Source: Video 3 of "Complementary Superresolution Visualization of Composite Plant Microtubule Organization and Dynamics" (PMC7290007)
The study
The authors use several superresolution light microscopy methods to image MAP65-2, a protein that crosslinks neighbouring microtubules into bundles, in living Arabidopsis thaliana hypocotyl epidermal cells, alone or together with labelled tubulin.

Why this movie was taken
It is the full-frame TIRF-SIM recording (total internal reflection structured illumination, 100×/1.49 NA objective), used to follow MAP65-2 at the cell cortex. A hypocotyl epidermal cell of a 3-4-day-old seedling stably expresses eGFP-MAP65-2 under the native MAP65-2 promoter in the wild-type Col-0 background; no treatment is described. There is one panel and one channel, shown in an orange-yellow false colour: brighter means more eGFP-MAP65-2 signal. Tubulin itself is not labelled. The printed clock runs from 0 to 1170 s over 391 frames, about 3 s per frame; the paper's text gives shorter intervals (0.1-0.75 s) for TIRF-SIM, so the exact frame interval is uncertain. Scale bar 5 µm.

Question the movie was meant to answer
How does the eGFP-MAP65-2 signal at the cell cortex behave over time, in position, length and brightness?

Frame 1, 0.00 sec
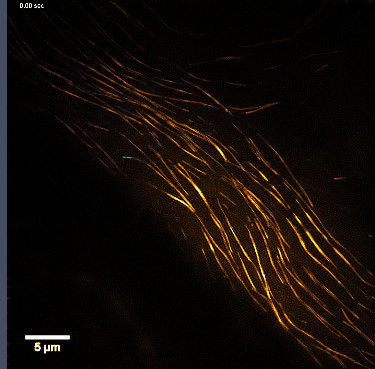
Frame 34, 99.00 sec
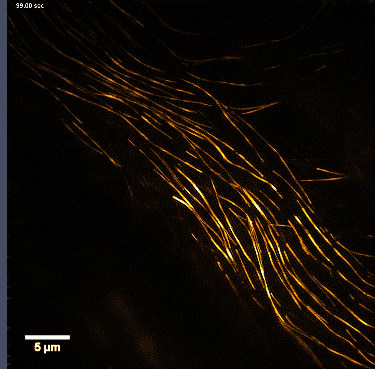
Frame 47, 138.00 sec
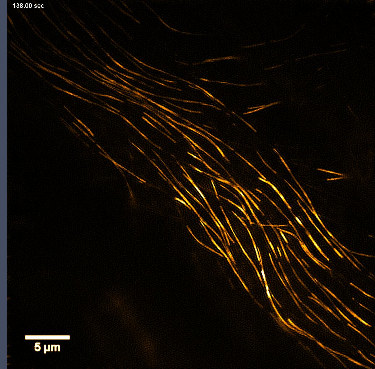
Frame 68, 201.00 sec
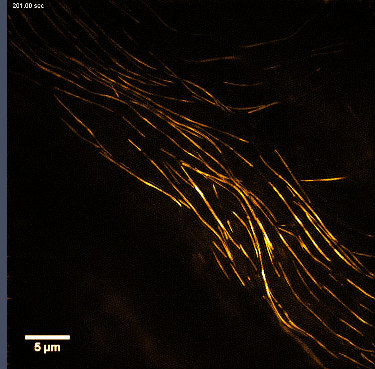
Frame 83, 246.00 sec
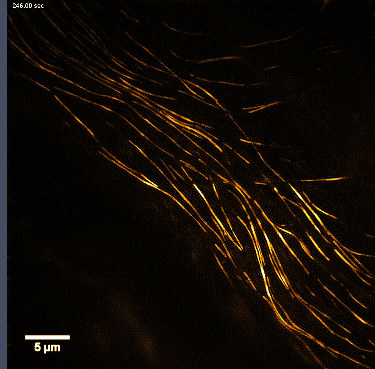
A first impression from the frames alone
One cortical site recurs as bright core, leftover spot and fixed strand end for most of the recording. Seen: in frames 1-101 the persistent lower bright stretch begins at or covers this site. In frames about 179-201, after the long track has broken, a small bright MAP65-2 remnant sits at nearly the same place. From about frame 212 to 368 a bright, often double, strand ends there in almost every sampled frame, while its neighbours turn over. Around frames 290-313 signal runs on past the site, then the end returns close to it. By 379-391 the end has slipped back by only about 1 µm. Note 11 held that the leftover spots were not lasting anchors because they vanished, but the site itself appears to be reused. Established: plus ends normally wander by micrometres within tens of seconds, whereas minus ends and crosslinked overlaps are more stable. Inference: the site could be an anchored minus end or nucleation site, a membrane or wall obstacle, a repeated severing point, or a pause site where crosslinked overlap resists shrinkage.

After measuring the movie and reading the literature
Bundle end holds still, but site isn't special
A glowing end in a plant cell's microtubule array grew to one point and stayed within about a tenth of a micrometre for nearly three minutes, but it is one of 25 such long holds counted in this movie, and the wider impression of one site reused throughout merges several different ends.

First, what could not be tested: which kind of microtubule end stands at this site. The movie has no tubulin or end marker, so cause and polarity are inferred.

The reader saw one spot act in turn as bright core, leftover fragment and fixed strand end. Part is real. Around frame 229 a strand end grew to a point near (262,277) and stopped. Through frames 231-285, about 165 s by the uncertain clock, it stayed within 0.11 µm and crept back at 0.07 µm/min, with no image drift.

The longer story does not hold. In frames 1-118 signal runs through the point, and the core's sharp upper edge lies 0.5-0.8 µm higher. The fragment at frames 195-201 is an oblique piece of another strand. Just before the hold the end reached y 281, collapsed to 268 and regrew. Three growth episodes at 3.6-4.9 µm/min match the paper's 5.04 ± 1.30. After frame 288 signal passes the point. "One site" combines several ends.

Nor is the hold unusual: it is one of 25 lasting at least 55 frames, and the site ranks 28th of 233 by occupancy, though a neighbour 5-6 pixels away ranks 6th. The SIM movie has 68 comparable holds. Are vacated sites reused? Dark sites regained an end in 31 of 170 cases against 143 of 1035 nearby positions (p=0.13); sites only passed over, 22 of 68 against 86 of 397 (p=0.06). Both lean towards reuse, neither clearly.

The likeliest cause is an ordinary slow end, probably a minus end, of the bundle or of the partner that limits the overlap. The paper says MAP65-2 lasts only as long as the overlap, and Figs 8 and 9 show fixed edges beside sloping ones. But in the two-colour movie most tubulin signal also drops where MAP65-2 ends (772 samples), which speaks against microtubules usually running on unlabelled. A paused plus end remains possible.

One detail stays open. In frames 203-229 a faint transverse line joins two strand ends at this height (excess 11.6 ± 1.1), perhaps a crossing microtubule. It is absent during the hold and the end had overshot it, so a crossover stop or cut is unproven. An anchor lasting the whole movie is not supported. The behaviour is known in kind.

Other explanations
1. Stop or severing at a crossing filament, about 12%. FOR: a faint transverse line at y 276-278 between two strand ends in frames 203-229, excess 11.6 ± 1.1 over rows above and below (frame SE, ignores correlation), against -0.9 ± 2.9 in 189-202. AGAINST: no excess (-6.3 ± 0.9) during frames 231-285; the end had overshot to y 281 in 218-221; no cut seen. Frames 150-180 also give 9.2 ± 2.1, but other strands cross that window.
2. Paused plus end with MAP65 resisting shrinkage, about 12%. FOR: growth runs into the hold; MAP65 limits shrinkage in vitro. AGAINST: it had just collapsed from 281, and 165 s of near-constant position is unusual for a plus end.
3. Lasting anchor or nucleation site used throughout, about 5%. Across the main movie, sites whose strand went dark regained an end in 31 of 170 cases against 143 of 1035 displaced positions (18.2 v 13.8%, Fisher p=0.13); where signal merely passed over, 22 of 68 against 86 of 397 (32.4 v 21.7%, p=0.06). Both lean toward reuse but neither is clear, and positions are not independent, so a modest reuse effect is not excluded.
4. Drift, focus or display artefact for the hold, about 1%. Frames after about 320 are dimmer and less sharp.

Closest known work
Nearest: PMC7290007 (source, opened in passages): fixed edges beside dynamic ends in kymographs of other bundles; does not count holds or analyse stopping positions. PMC3578873 (opened, passages): in vitro MAP65-1/4 bundles, with a model in which MAP65 bonds stop shrinkage near the neighbouring microtubule's end; differs in being in vitro and other MAP65s. PMC8211667 (opened, passages): daughter minus ends held at cortical nucleation sites until katanin frees them; has molecular markers. PMC10756542 (opened, passages): states that SPR2 binds and stabilises minus ends. PMC10630750 (opened, passages): MAP65-2, -6, -7 localisation on interphase bundles. PMC10095862 (abstract only): katanin at crossovers and nucleation sites. Lucas et al. 2011 known only as cited by the source. What is left as new: only the count of holds and the null-leaning reuse test, in one cell each.

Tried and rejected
Reuse as a general effect: 23% v 7-10% with an all-direction control, but that control fell off the strands. With along-strand controls the first version gave 9-12% at dark sites, mostly below displaced positions; it filtered the two groups unequally. The fairer version gave 18.2 v 13.8%. The simple threshold end tracker is unreliable before frame 180 and after 320 because strands overlap. Image-border ends topped the first list and were excluded. Tubulin check in Video_1 gave only weak support for the overlap version, and lowered its probability.

